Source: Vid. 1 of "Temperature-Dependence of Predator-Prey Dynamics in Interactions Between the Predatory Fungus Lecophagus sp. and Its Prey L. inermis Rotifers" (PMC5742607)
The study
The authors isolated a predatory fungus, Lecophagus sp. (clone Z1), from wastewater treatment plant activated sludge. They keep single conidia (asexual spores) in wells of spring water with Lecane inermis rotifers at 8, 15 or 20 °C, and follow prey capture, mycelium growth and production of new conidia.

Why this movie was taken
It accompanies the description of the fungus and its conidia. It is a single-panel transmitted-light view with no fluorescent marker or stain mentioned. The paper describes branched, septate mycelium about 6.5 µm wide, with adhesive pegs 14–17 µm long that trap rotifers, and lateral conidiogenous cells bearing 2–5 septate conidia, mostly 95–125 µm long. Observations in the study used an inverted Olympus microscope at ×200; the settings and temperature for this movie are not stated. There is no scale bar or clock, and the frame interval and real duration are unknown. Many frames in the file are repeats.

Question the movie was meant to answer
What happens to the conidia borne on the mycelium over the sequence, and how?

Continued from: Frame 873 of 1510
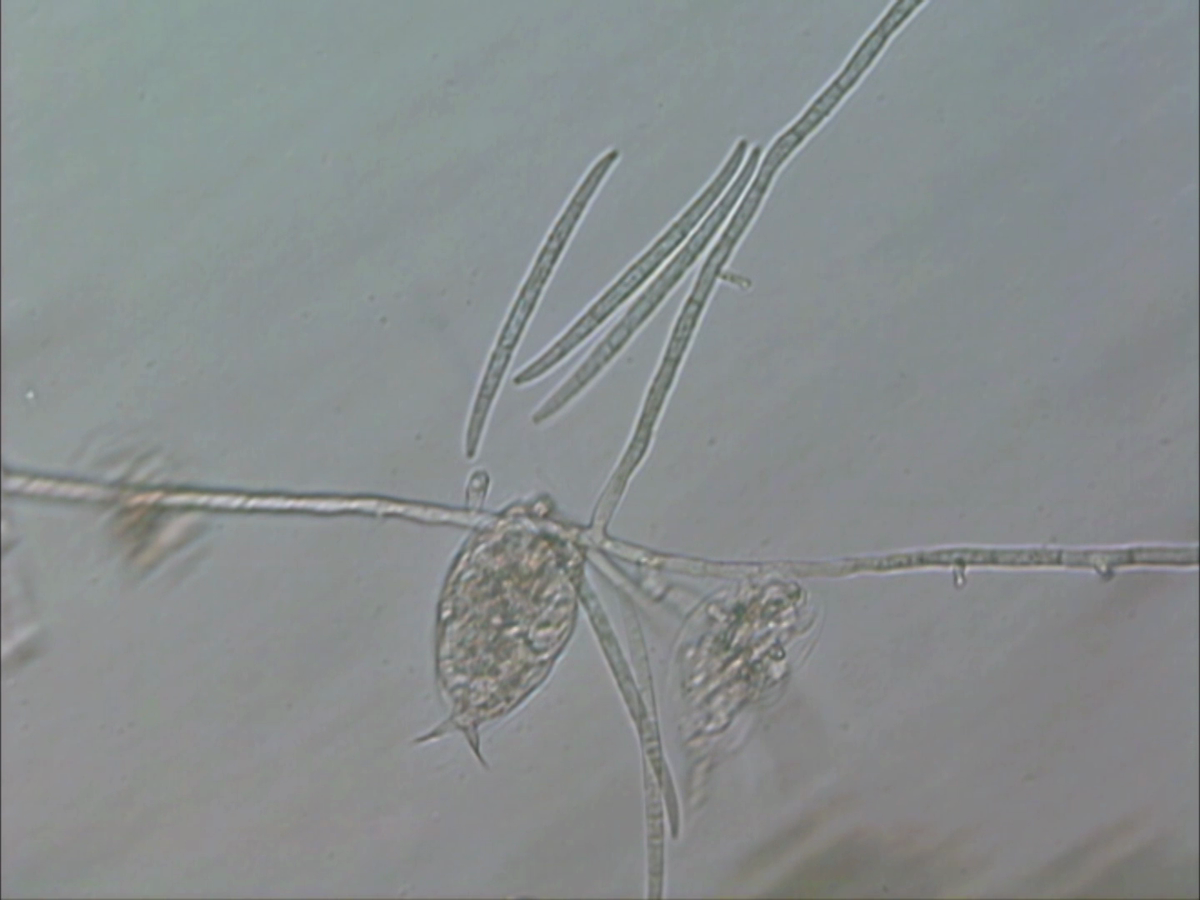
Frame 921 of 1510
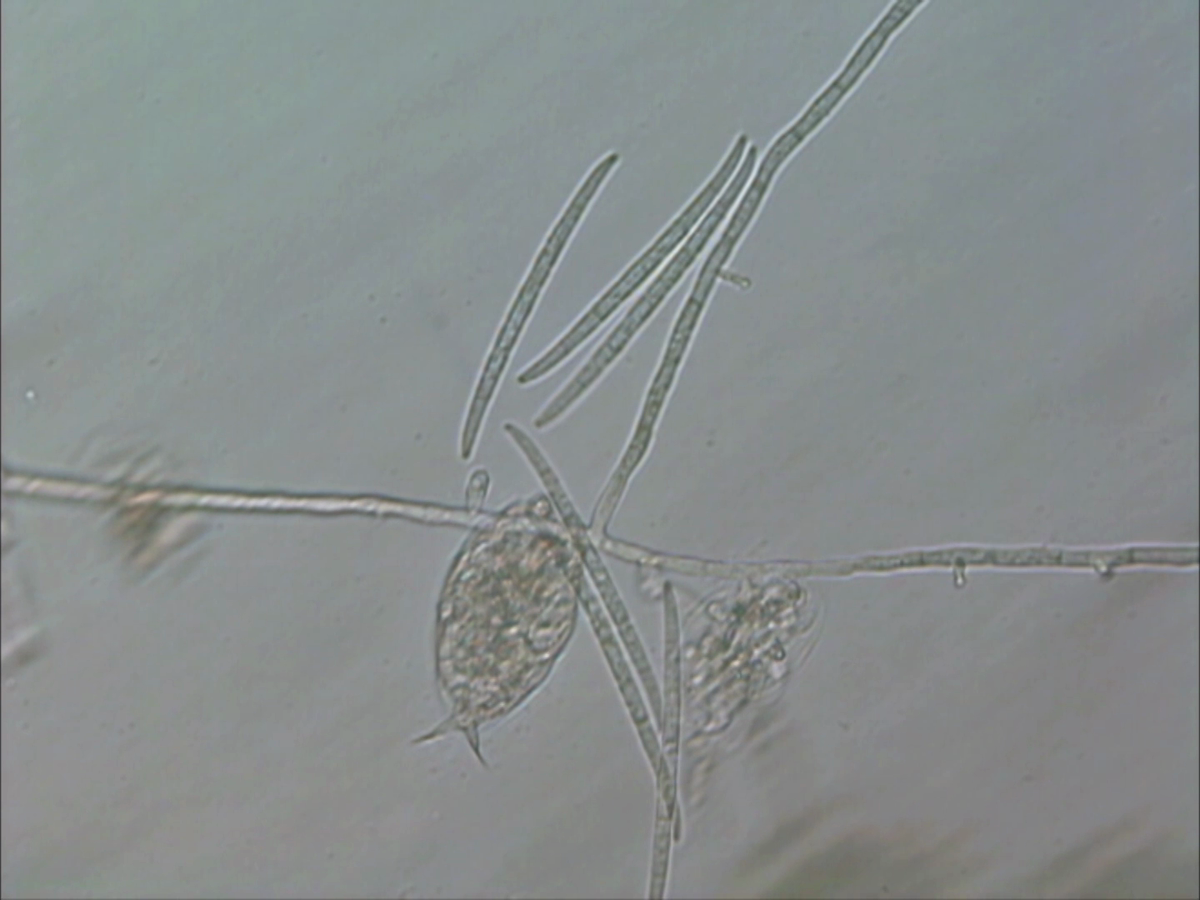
The second group has released conidia too. One spore now lies across the main hypha, its tapered tip beyond it and its other half beside the first prey. The visible length, close to that of the first group's spores, crosses the hypha partway along, which a conidium still held by its base could not do. Its faint end appears abruptly as the oblique rod between the prey disappears, so that rod was probably this spore, tilted and now swung round. It then sharpens gradually and advances slightly toward the first group.

The long strand's inner end pivots toward the second prey and comes into focus as a closed, tapered end near the short projection, supporting my inference that it is loose. With the banded spore at the first prey's flank, this makes at least three conidia; that spore's inner end is still hidden. A slight focus shift contributes to the final crispness, but the mycelium stays put, so passive pivoting in weak flow or sinking remains likeliest. The first group barely moves.

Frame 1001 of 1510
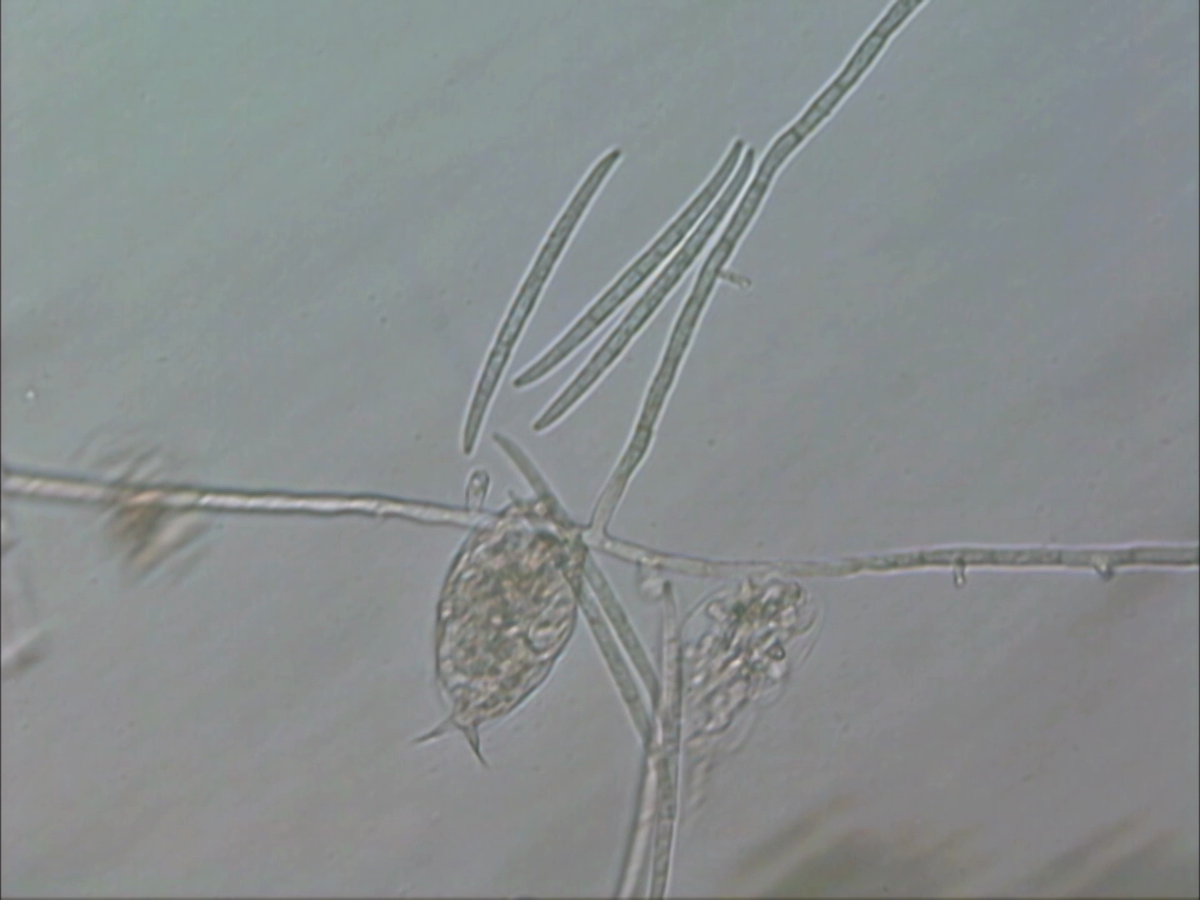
The second group of conidia keeps breaking its alignment, and more spores are now visible than I had counted. The crossing spore's tip fades early and then sharpens again while the hyphae hold their focus, so the spore probably dips and partly levels. It also pivots by a degree or two, tip toward the bare conidiogenous cell, as a free spore would.

Late in the interval the spore lying beside the first prey's flank slides lengthwise: a short, tapered end in line with it pokes out beyond the main hypha, over the top of the first prey. Both of its ends now lie away from any conidiogenous cell, so this second spore is probably free too.

At about the same time, the long strand's inner end turns pale and broad, and two rods, one pale and one banded, now run side by side out of view, where only one did before. The pale one angles away from the second prey. Together with the spores beside the first prey, they suggest at least four conidia, within the reported 2–5 per conidiogenous cell. Perhaps one spore slipped past another and tilted both, as if a weak contact gave way.

The first group barely moves, and no germ tubes or pegs are visible on any spore.

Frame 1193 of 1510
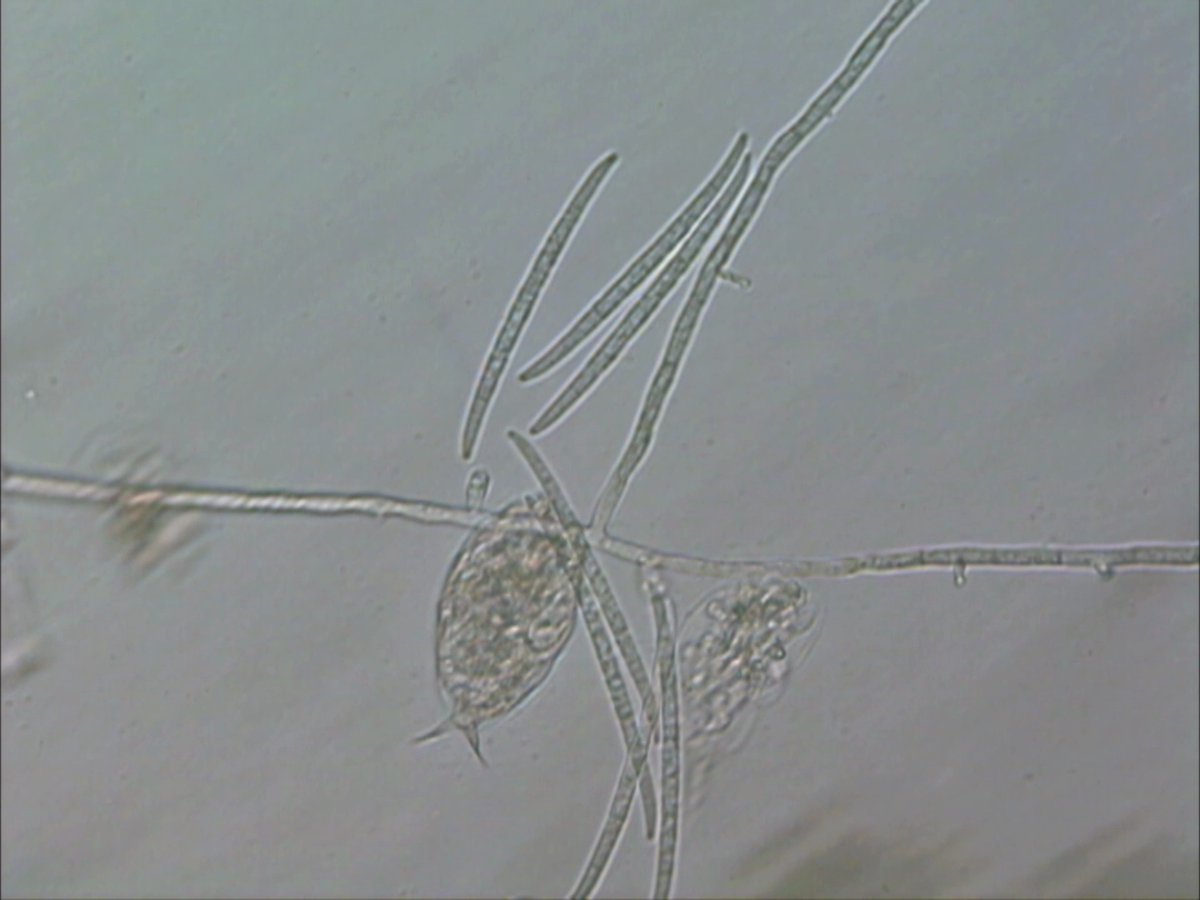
The second cluster of conidia keeps fanning apart, and at least four spores can now be traced, which firms up my earlier count. The crossing spore dips briefly at its tip, then levels. It is now banded and close to the length of the first group's spores, lying across the hypha as a whole, free conidium. Beside it, a second spore's tapered outer end becomes exposed, while its other tapered end still shows just beyond the hypha, above the first prey. The two ends lie about one spore length apart on one line, so this too is probably a whole, free conidium.

The long strand's closed inner end comes into focus early, close to the short projection. That makes the projection a likely conidiogenous cell, but overlap hides whether the two still touch. The pale neighbour then swings gradually by roughly ten degrees, outer end toward the first prey, and comes to cross the exposed spore. Its inner end also seems to slip outward along the long strand, as a weakly held or free spore would.

The first group shifts only by a percent or two. With the mycelium still and no germ tubes visible, passive pivoting and sinking remain likeliest.

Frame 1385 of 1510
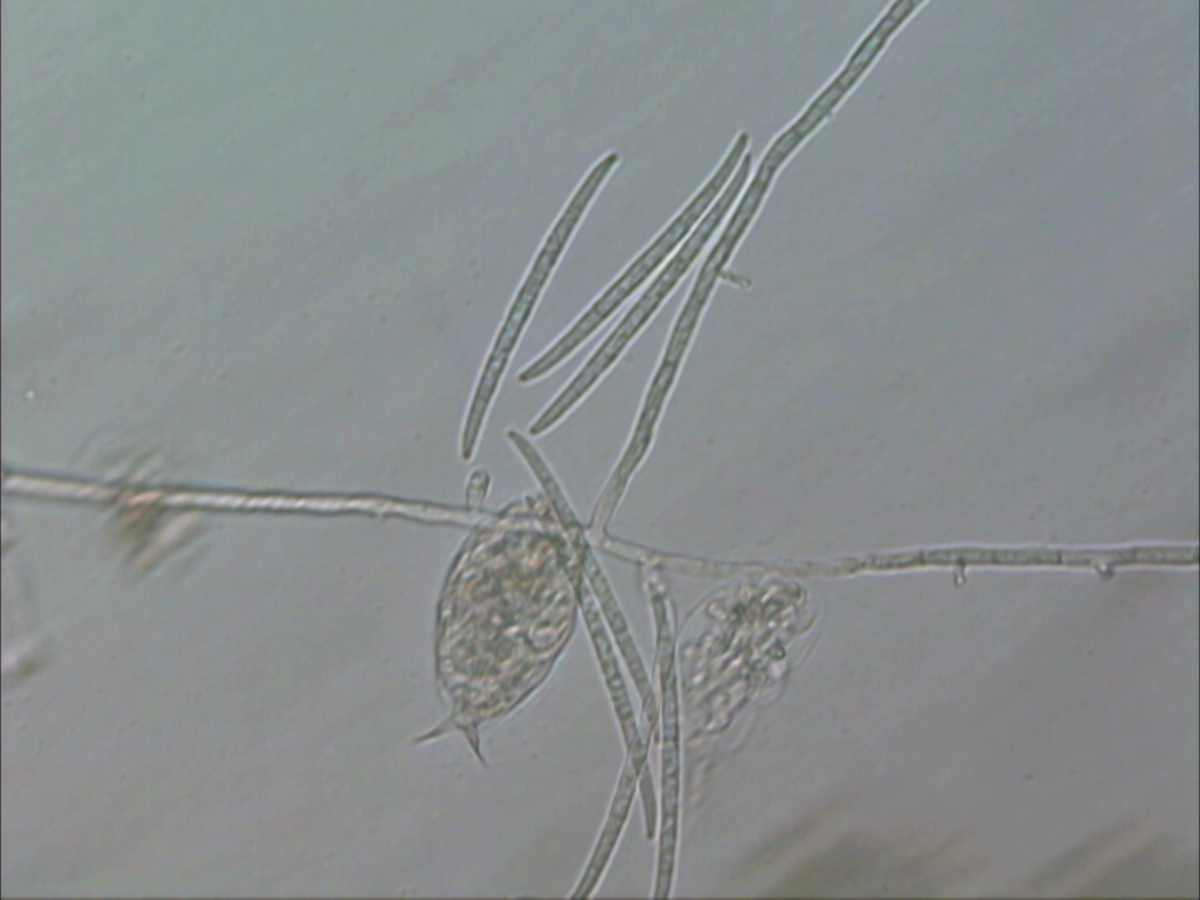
The conidia of both groups show no further release or separation over this interval, but this cannot be read as the spores coming to rest. The whole picture has stopped changing: spores, hyphae, prey and the specks in the water keep exactly the same positions and focus, where before the specks drifted and the outlines varied. The recording has most likely been held on a single image, so it reports nothing about flow, sinking or attachment here.

The arrangement it holds is still informative. Dispersal so far has carried the first group's spores less than a spore length from their conidiogenous cell, which remains bare with no replacement bud. In the second group, the crossing spore, its exposed neighbour and the two outer strands lie overlapped between the prey, one across the hypha. Neither pegs nor germ tubes appear on the visible parts of the spores.

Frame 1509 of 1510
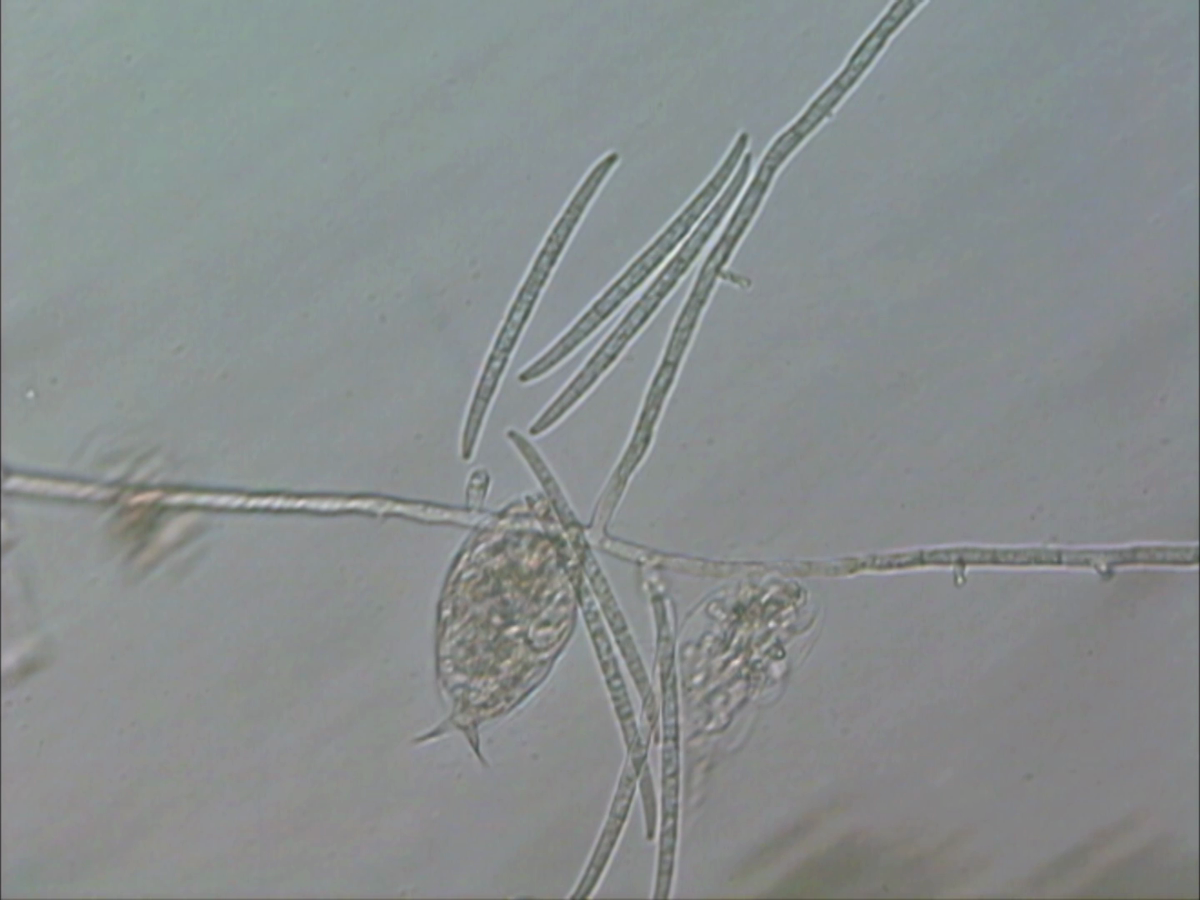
The conidia of both groups are shown in the same arrangement to the end of the movie, but the picture still does not change at all, so it adds no evidence that they are at rest. The last real observation is of spores that were still turning and slipping slightly.

The movie's answer is therefore separation and passive scattering. The first bundle fanned at its tips, and its three spores left their conidiogenous cell one after another and drifted apart. The second also fanned and released spores, probably at least two, though overlap leaves the other attachments uncertain. Weakening septal joints and surface adhesion, with slight water movement, probably explain this, but the joints were never resolved.

The visible spores remain whole, without pegs or germ tubes, and the first conidiogenous cell stays bare. The spores end up close to the parent, so wider dispersal or prey capture lies beyond this record.

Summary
*Lecophagus* turns captured rotifers into mycelium and conidia. Adhesive pegs hold the prey, and nutrients from it probably support the spore clusters on the hypha beside it. There is no clock, so times are frame numbers. At frame 1, two rotifers are already dead and a tight bundle of three full-sized conidia stands on one conidiogenous cell. By frame 89 the bundle has opened at its tips and the middle spore's base is clear of the cell; the spore nearest the branch and then the outer one follow by 157, leaving a conidiogenous cell that stays upright and closed. The spores then pivot, by up to about 20 degrees at a time, and slide past one another.

A second cluster lies out of focus across the other prey. Its strands begin to part at about 360–430, and one swings out from beneath the prey to stand clear by about 560. A spore probably slides free at about 620, one lies across the hypha by 921, a second does so from about 1000, and at least four can be traced by 1193. From about 1180 the picture is frozen, so the end of the movie cannot show whether the spores come to rest. The mycelium keeps still while they move, so the spore movement is probably passive, in weak flow or sinking.

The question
The conidia separate from one another, detach from their conidiogenous cell and scatter a short way, whole and without visible germ tubes or pegs. The first group shows this clearly: bundled at frame 1, fanned at 89, all released by 157, and apart beside a bare conidiogenous cell in the last changing images. The second group supports it, with one spore lying across the hypha by 921 and probably a second from about 1000, although overlap hides the other attachments.

The movie answers what happens clearly but how only partly. Abrupt opening followed by slow drift suggests that a weak hold gave way. The septal break, any mucilage and the water movement are not resolved, and no speed can be given. Overlap of successive images smears fast turns, so some apparent blurring of the spores is motion rather than tilt.

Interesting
1. The three conidia leave one conidiogenous cell in sequence, not together: the middle spore during the opening of the bundle, then the one nearest the branch (about 103–118), then the outer one (about 127–136). Each joint therefore seems to give way separately, perhaps levered by the fanning. I am confident of the order, not the cause. Wall staining with high-speed imaging, and electron microscopy of the septa before and after release, could test this.

2. The outer conidium is bowed in the bundle and remains gently curved when free. Its curvature is therefore probably grown in, at least partly, which weakens my idea that straightening spores spring the bundle open. I am moderately sure, because tilt alters apparent shape. Three-dimensional measurements of the same spores before and after release would test it.

3. Both clusters arise beside consumed rotifers, next to pale hyphal segments, while unoccupied pegs elsewhere show no conidia. Prey-derived nutrients may trigger sporulation locally. This is tentative, with only two clusters and the second one's origin partly hidden, and *Lecophagus* can also use dissolved nutrients (PMC8873159). Mapping conidiogenous cells against capture sites, or feeding labelled prey, would test it.

